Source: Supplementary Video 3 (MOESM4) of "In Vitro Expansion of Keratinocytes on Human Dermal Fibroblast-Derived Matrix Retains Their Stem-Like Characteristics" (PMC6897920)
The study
The authors grow primary human neonatal keratinocytes (passage 4 or 5) in a defined, serum-free, feeder-free, low-calcium medium. They compare three substrates: a cell-free matrix laid down by human dermal fibroblasts (Fib-Mat), a collagen I coating, and no coating. Each is tested on tissue culture plastic (TCP) or etched glass coverslips (EGC).

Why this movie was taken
It is one of six time-lapse movies, one for each substrate and support, used to compare keratinocyte behaviour. Here the cells are on collagen I-coated EGC, the coating recommended for this medium. Cells were seeded and left overnight to attach before filming. Single panel, transmitted light (it looks like phase contrast), no fluorescent marker, 10x objective. One frame every 15 min; the printed clock (h:min) runs from 00:00 to 45:45. No scale bar; pixel size not stated.

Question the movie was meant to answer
How do keratinocytes on collagen I-coated glass move, how are they arranged relative to one another, and do their motility and size change over about two days?

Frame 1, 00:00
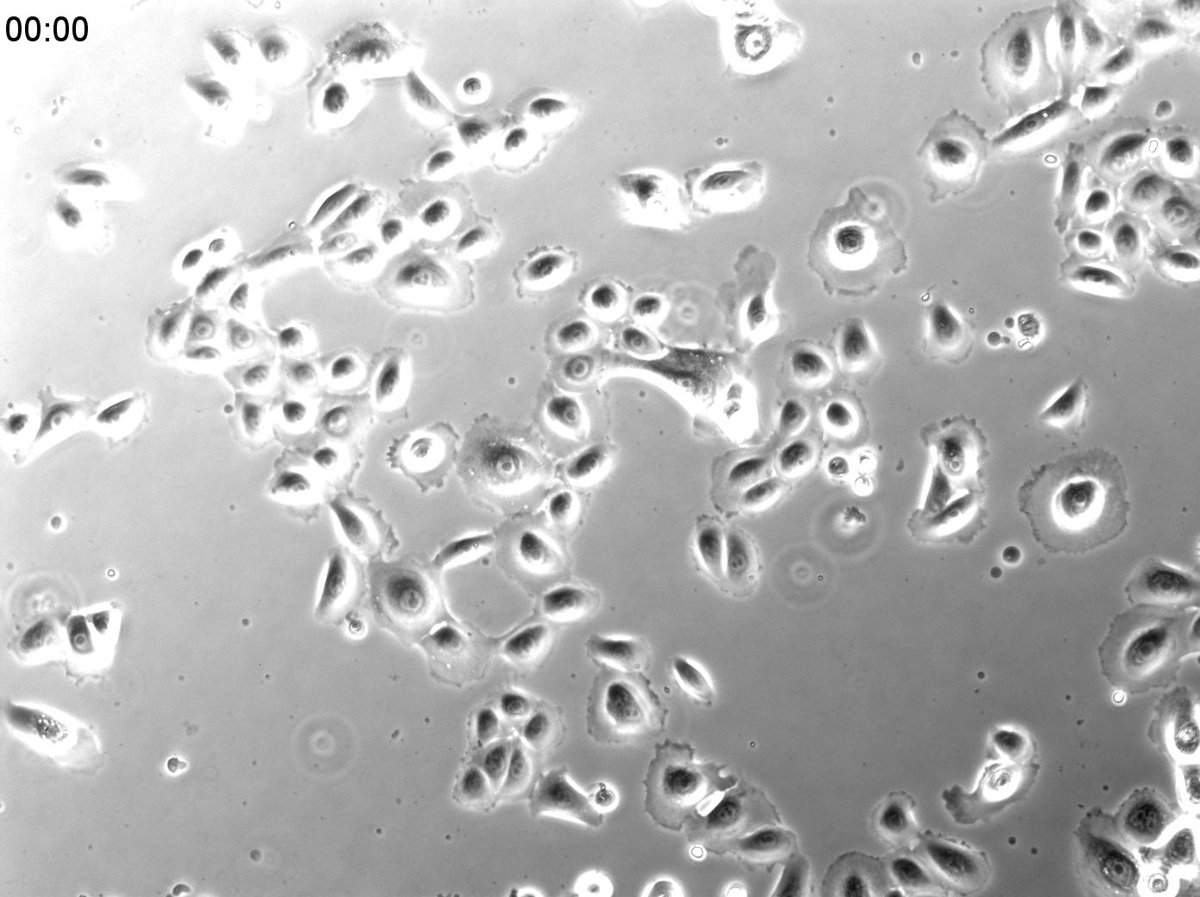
These are primary human keratinocytes, epidermal cells that in skin sit on a basement membrane and crawl when a wound opens. On this coating they probably grip collagen I through α2β1 integrin; keratinocytes are also known to lay down their own laminin-332 and bind it through α3β1 and α6β4. Rac-driven actin polymerisation pushes out the lamellipodium, and myosin pulls the cell body after it. Low calcium normally keeps cadherin junctions and desmosomes weak, so neighbours can touch without locking into a sheet. The movie asks how far collagen on glass supports crawling, grouping and small cell size over two days.

After the overnight attachment, most cells have adhered and spread, but they cover only part of the glass. Many small, compact cells sit in loose clusters and chains, often with bright gaps between the bodies, consistent with weak junctions. Single cells occupy the open glass. Some are already polarised, with a lamella on one side, while others spread a broad, ragged-edged lamella all around a thick nuclear region, implying protrusion without a chosen direction. Size already varies widely; the largest, flattest cells may be leaving the proliferative pool, though shape alone cannot show that. A few round, refractile cells are loosely attached, dividing or dying. Movement cannot be judged from one frame.

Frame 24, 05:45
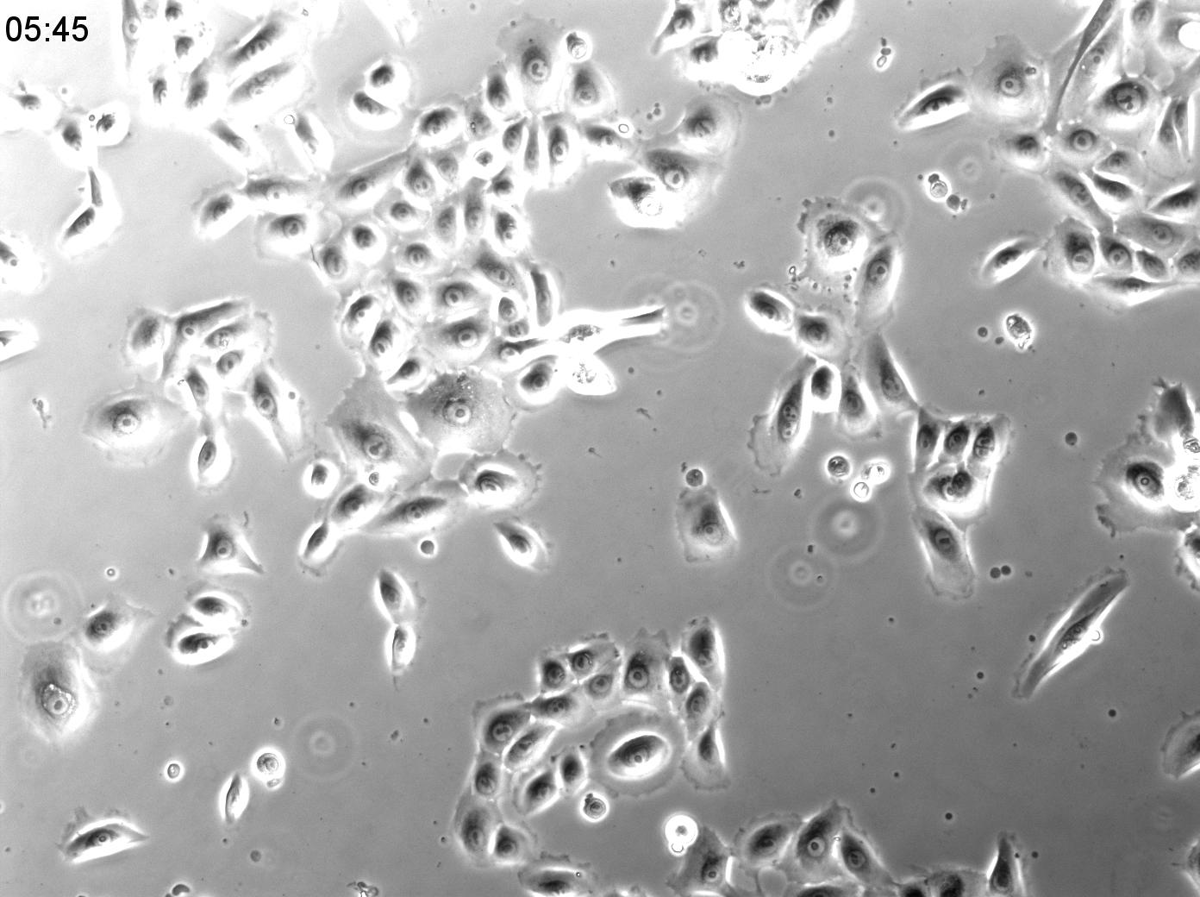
The keratinocytes crawl actively and keep changing neighbours, and the net result is gathering. The ring and chains seen at the start break up within the first hour or two. By about three hours, many small cells have collected into a compact colony, which grows as the group on its flank arrives. Debris stays fixed on the glass, so this is real migration: the median cell moves about 0.8 of the spacing between neighbouring nuclei in an hour. Bright seams persist between many colony cells, so they probably hold together through transient contacts and contact-guided crawling more than mature junctions; low calcium weakens cadherins but does not abolish them. Another group now forms an arc beside a large cell.

Motility is uneven. Small cells alternate between compact, elongated and fan-shaped forms, consistent with repeated Rac-driven protrusion and myosin-driven retraction. The large granular cell shifts by less than its own length, but carries its attached small cells to the colony. Some singles remain outside groups. Gathering alone cannot separate adhesion from chance encounters.

Cells are also dividing. One rounds at 01:15, pinches by 01:45 and is a pair at 02:00. A single cell crawling on open glass rounds at 03:30, is a doublet at 04:00 and has respread as two by 04:30.

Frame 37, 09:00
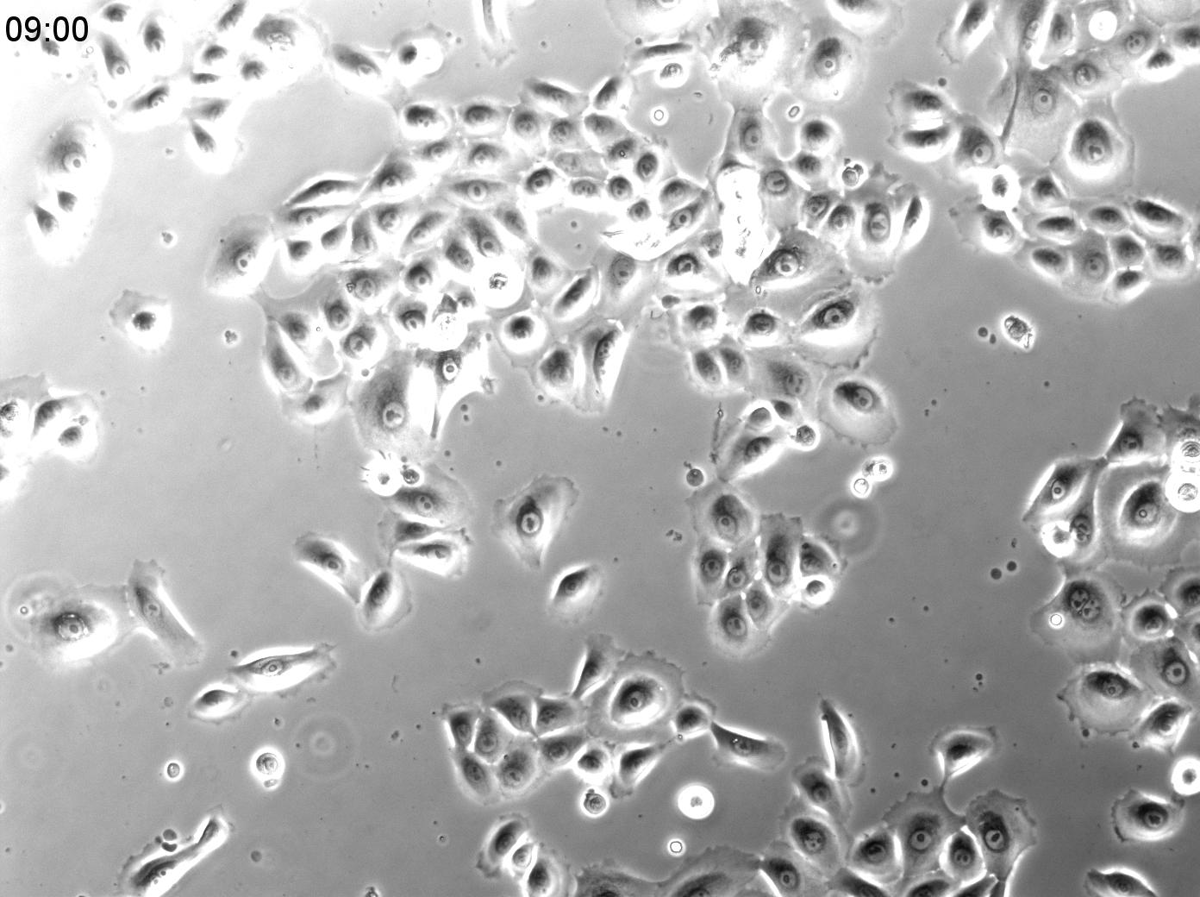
The keratinocytes keep gathering, but their groups are dynamic: they fuse, split and travel. The main colony takes in the group on its flank, then meets cells arriving from the opposite side, forming a broad, irregular network with open glass still inside it. Meanwhile the arc beside the large cell breaks apart. One handful of small cells leaves together and crosses open glass over about two hours, while the large cell stays with the remainder. Another small cluster joins large cells at the edge of the field.

This refines the earlier view of transient contacts: they can hold for hours yet still yield under traction, probably through weak cadherin adhesion, with leading lamellae pulling on collagen. Coordinated crawling without strong junctions could look similar.

Bright seams remain, so packing is not yet a sealed epithelium. Division continues as the arc comes apart: one of its cells is round by 07:15, a doublet at 07:45 and two narrow neighbours by 08:15. A loose cell beside it is round at 08:00, doubled at 08:15 and a respread pair by 08:30. Large and small cells still coexist, with no clear overall change in size.

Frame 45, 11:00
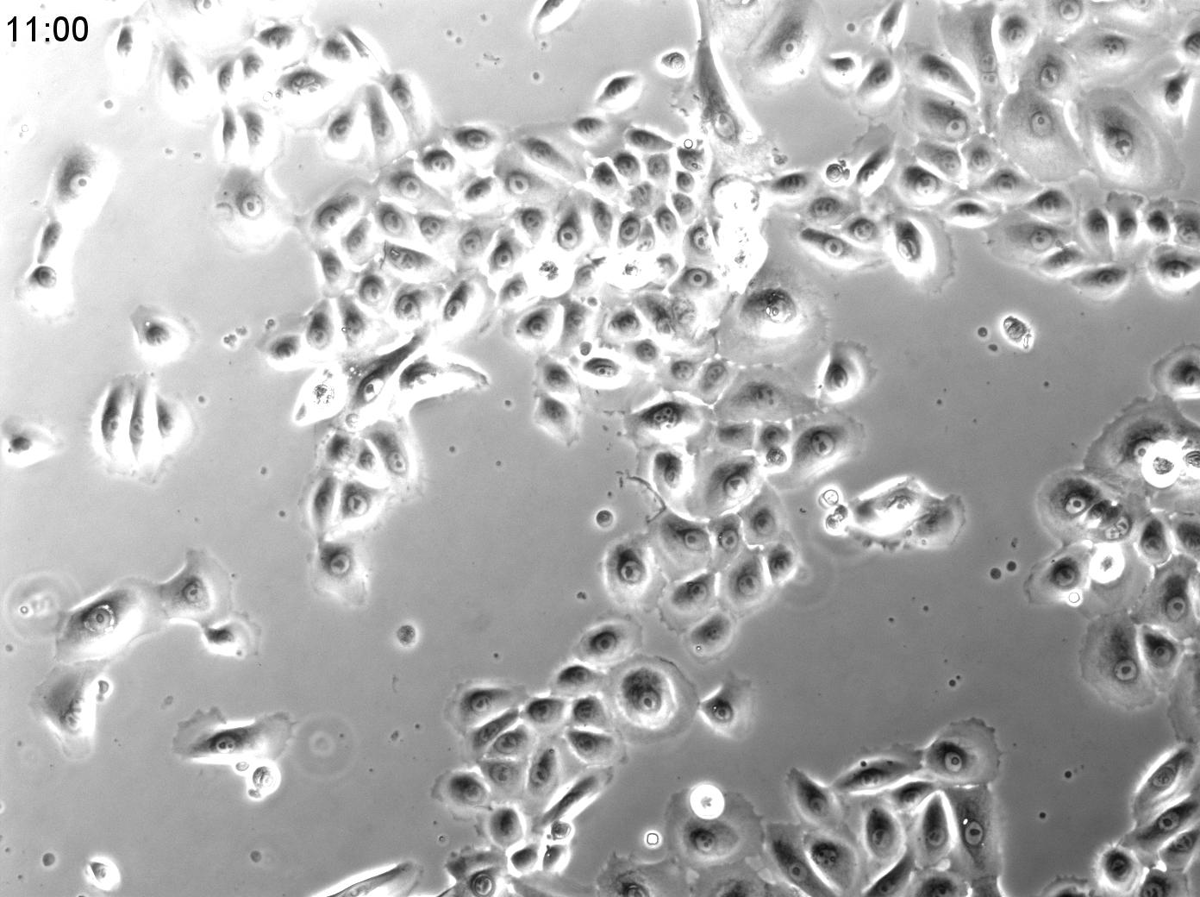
The keratinocytes are now joining their groups into one branching network, and the main colony is compacting. Its cells crowd inward until the open glass inside it has largely closed, while its edges connect with the upper groups and the cluster below. A lone cell elongates, crosses open glass and stops against that lower cluster, so recruitment of singles continues. On the opposite side, three elongated cells travel side by side behind shared-looking lamellae, leaving another cell behind, probably through weak adhesion plus aligned protrusion.

Division continues: a cell at the colony's lower edge rounds by 09:30, becomes a touching pair at 10:00, and both respread beside each other by 10:45. Nearby, a cell rounded on radiating retraction fibres at 09:00 becomes two adjoining bodies at 09:15, which spread as unequal neighbours by 10:30, probably a second division. Proliferation thus adds small cells to the group, although migration still drives most of its growth here.

Crowding may itself make colony cells look smaller. A very large cell at the colony edge keeps a broad lamella and moves little while smaller neighbours rearrange.

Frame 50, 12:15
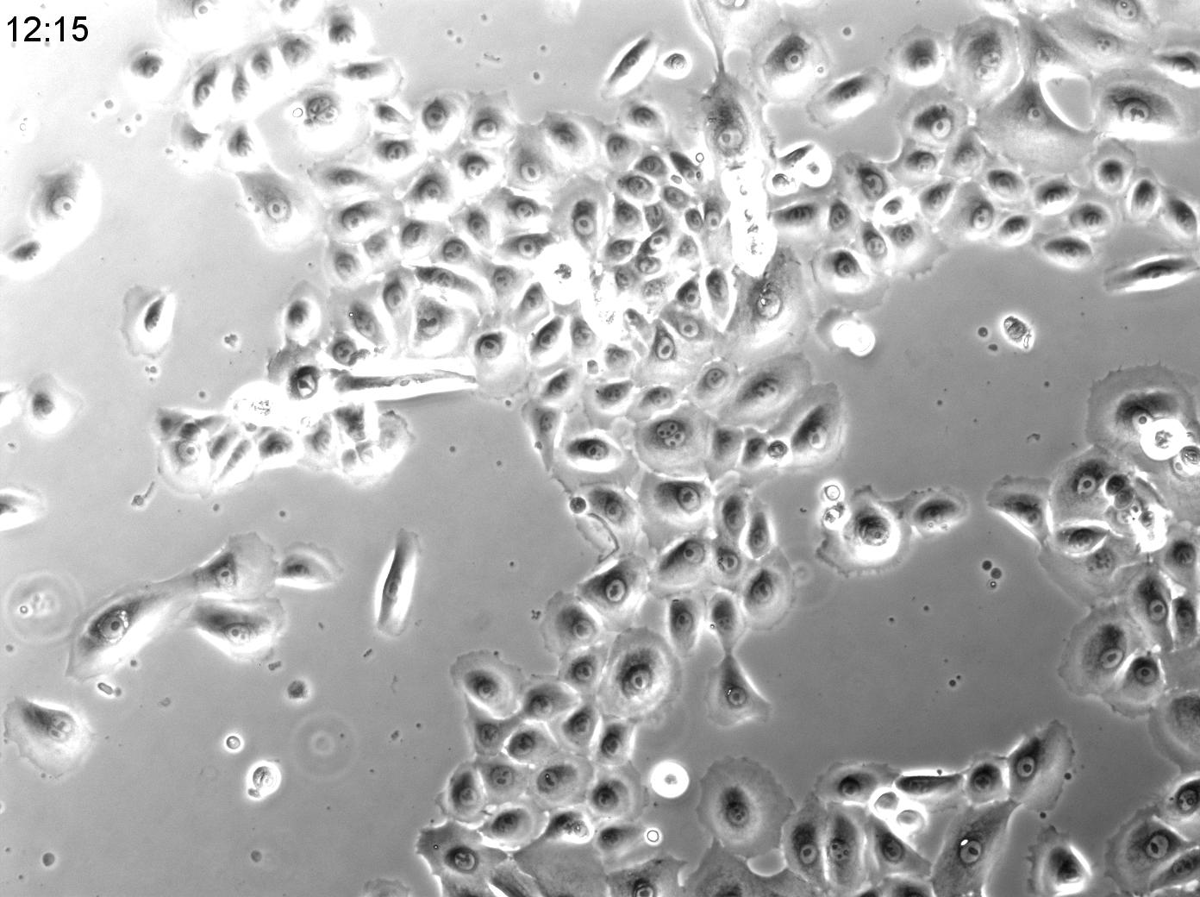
The network keeps growing while its edges stay fluid. The three side-by-side cells turn back toward the main colony and fuse with the small group hanging from its lower flank, forming a compact cluster. That group's end cell detaches and crosses open glass as a narrow crescent, moving sideways to its long axis. Another crescent cell travels the same way until it meets the large pair. This resembles fish keratocytes, where a broad actin front pushes and myosin draws in the rear; that mechanism is probable here.

Above the fused cluster, a strongly drawn-out cell stays stretched toward the colony, suggesting retained adhesion under traction. The central column now links colony and lower cluster more continuously.

Division goes on alongside: beside the colony, a cell is round by 11:45 and a touching doublet by 12:15, and the lower-edge group shows a similar sequence. A refractile cell near that group stays round throughout, so rounding alone does not identify division.

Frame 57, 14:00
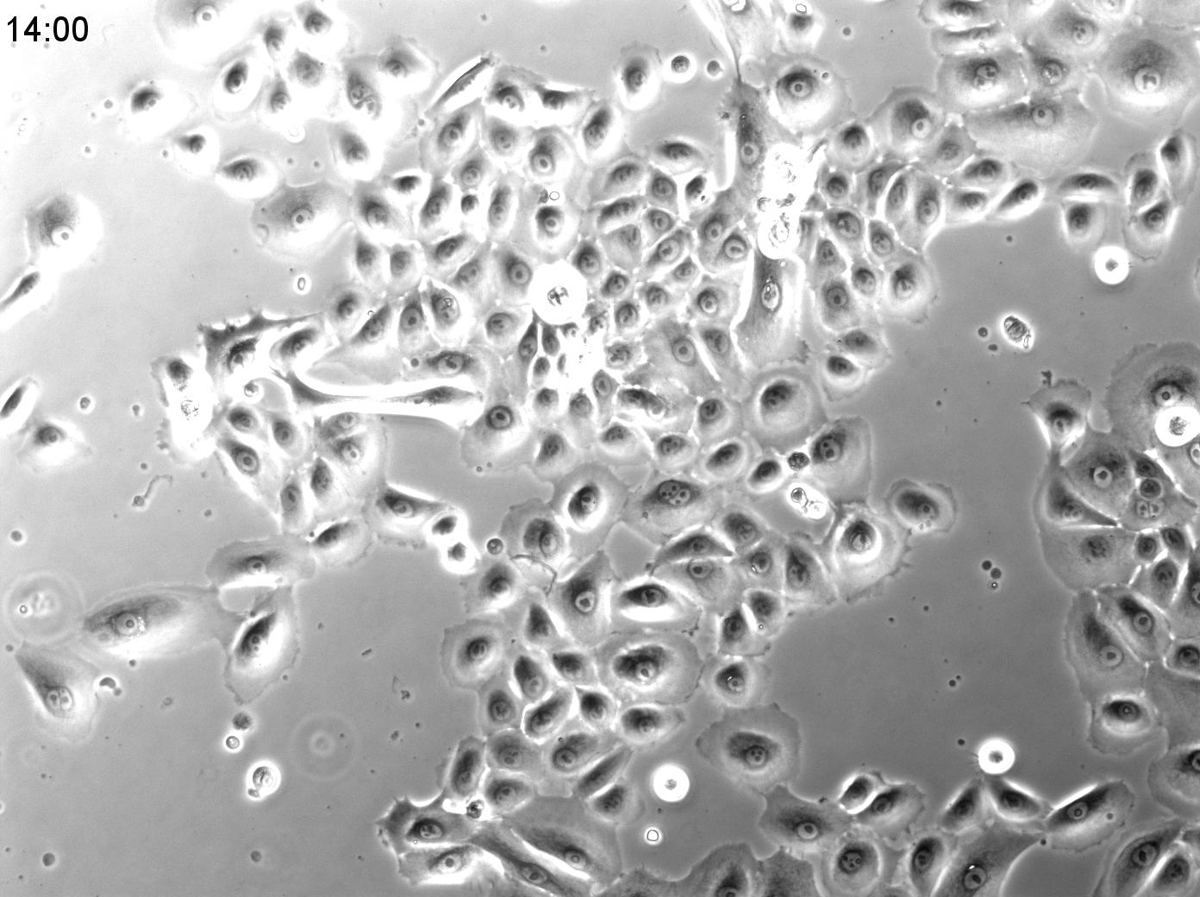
The keratinocytes now switch between crawling and dividing, and one cell does both. The crescent cell crossing open glass keeps migrating toward the central column until 13:15, is round by 13:30, stretches into a bright doublet at 13:45 and is two touching cells at 14:00. Entering mitosis, it probably dismantles most focal adhesions and builds a stiff actomyosin cortex, so it stops crawling without needing neighbours to divide. A cell inside the colony does the same, round at 13:00 and a pair by 13:45. The doublet beside the colony has meanwhile respread as two small, flat cells. Two newly round cells at the network's edges may be next.

Groups also keep reorganising. The compact fused cluster loosens and extends cells toward the large pair and the column, narrowing the gap between them. A broad cell that stood apart with its companion joins the column's opposite side. The colony's tightest patch also opens out and its cells look broader, supporting crowding, rather than a lasting size change, as the reason they looked so small.

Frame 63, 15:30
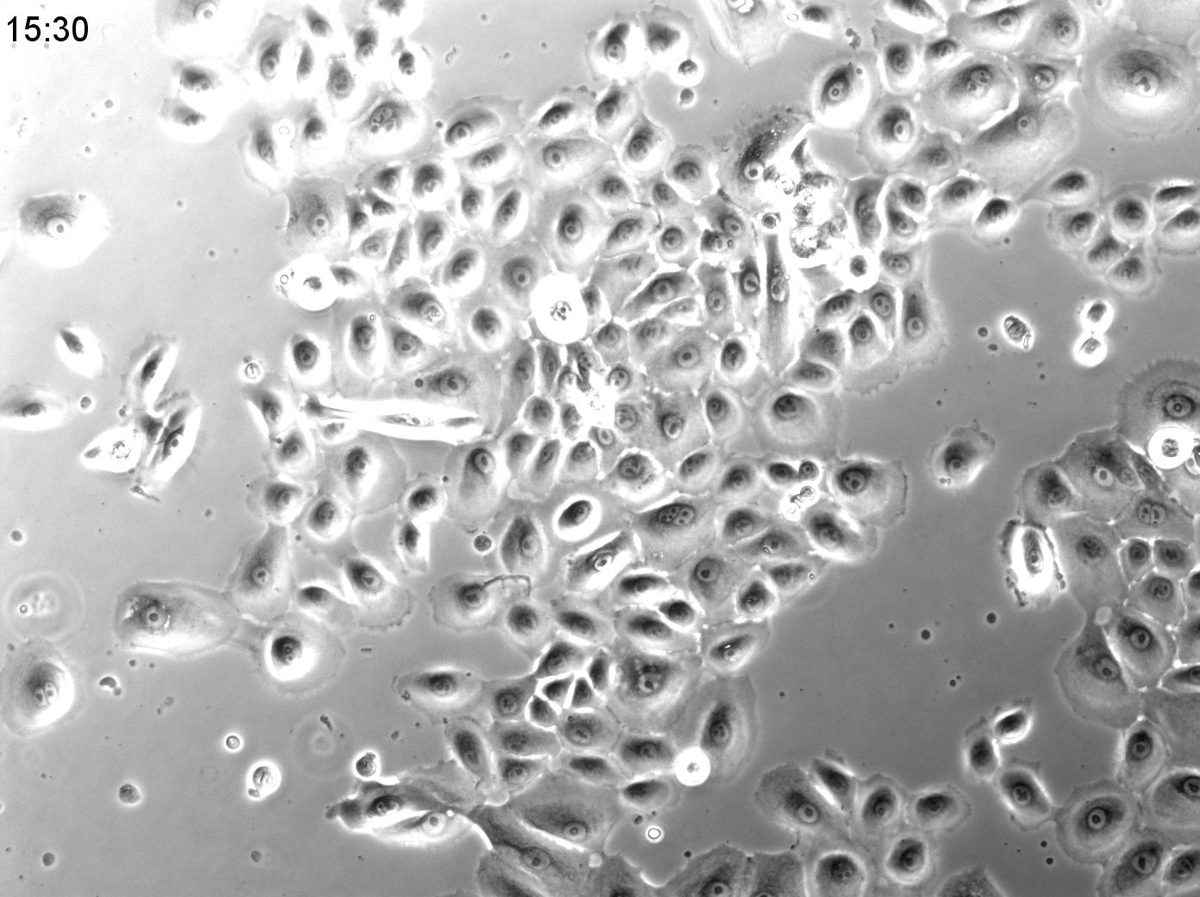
Divisions now come in a burst while cells trade between groups. The isolated doublet seen at 14:00 has respread as two small neighbours. Both cells that were round at the network's edges divide: the upper right one is a doublet by 14:15, and the one near the lower edge splits by 14:30 and its daughters spread. Two cells in the central column round and divide in turn, leaving small cells with bright gaps. One cell leaves the right-hand group, rounds up on open glass by 14:45 and becomes a doublet at 15:30, a second case of crawling then dividing.

Adhesion yields in several places. The colony's left flank tears: a few cells leave with a refractile one, while a spiky, stretched cell recoils. A bright cell left there at 14:45 is still round at 15:30 without dividing, so retraction is more likely than mitosis. A long tether above the bright cell mass releases just before 15:30, probably as myosin tension overcomes adhesion. A crescent-like cell leaves the colony's opposite edge and reaches the right-hand group in about an hour, so the network also loses cells.

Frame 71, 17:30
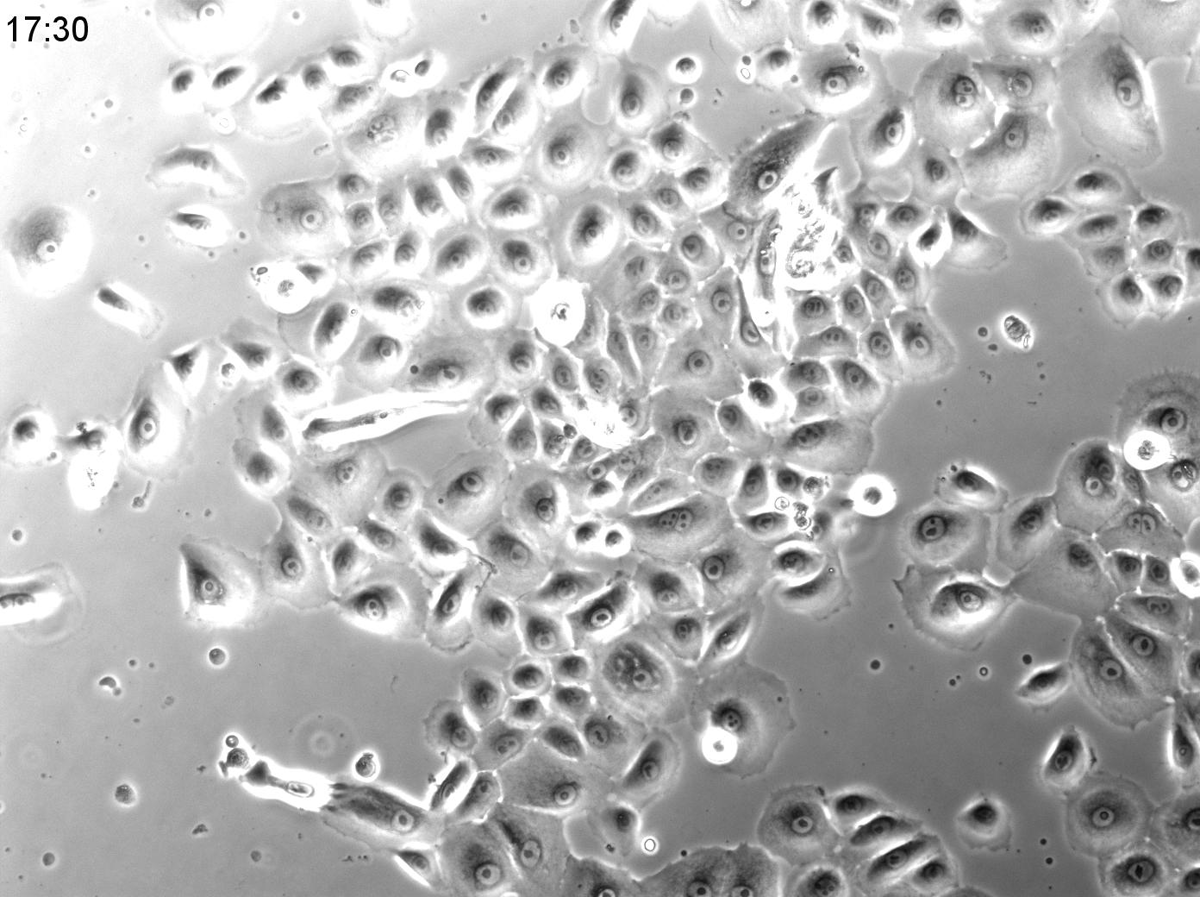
The keratinocytes are closing gaps between groups while continuing to divide. Cells beside the left-hand group broaden and elongate into the inlet separating it from the central column, so the two now meet along most of it. The cells that tore away with the refractile one are linked back to that flank by a chain. On the opposite side, a cell leaves the colony edge and joins a former loner, and both reach the right-hand group. A spiky cell there respreads with a broad lamella after rounding, without clearly dividing. Detachment is therefore reversible, probably because weak junctions can re-form whenever lamellae touch.

In the central column, two neighbours are round at 16:15; one is a pair by 16:30, the other by 16:45. A cell near the upper flank goes from round at 17:15 to a doublet at 17:30. The daughters born on open glass respread and join the upper right-hand group. Several other bright round cells persist, so they are probably not mitotic. An isolated flat cell narrows and moves, so large spread area can be temporary.

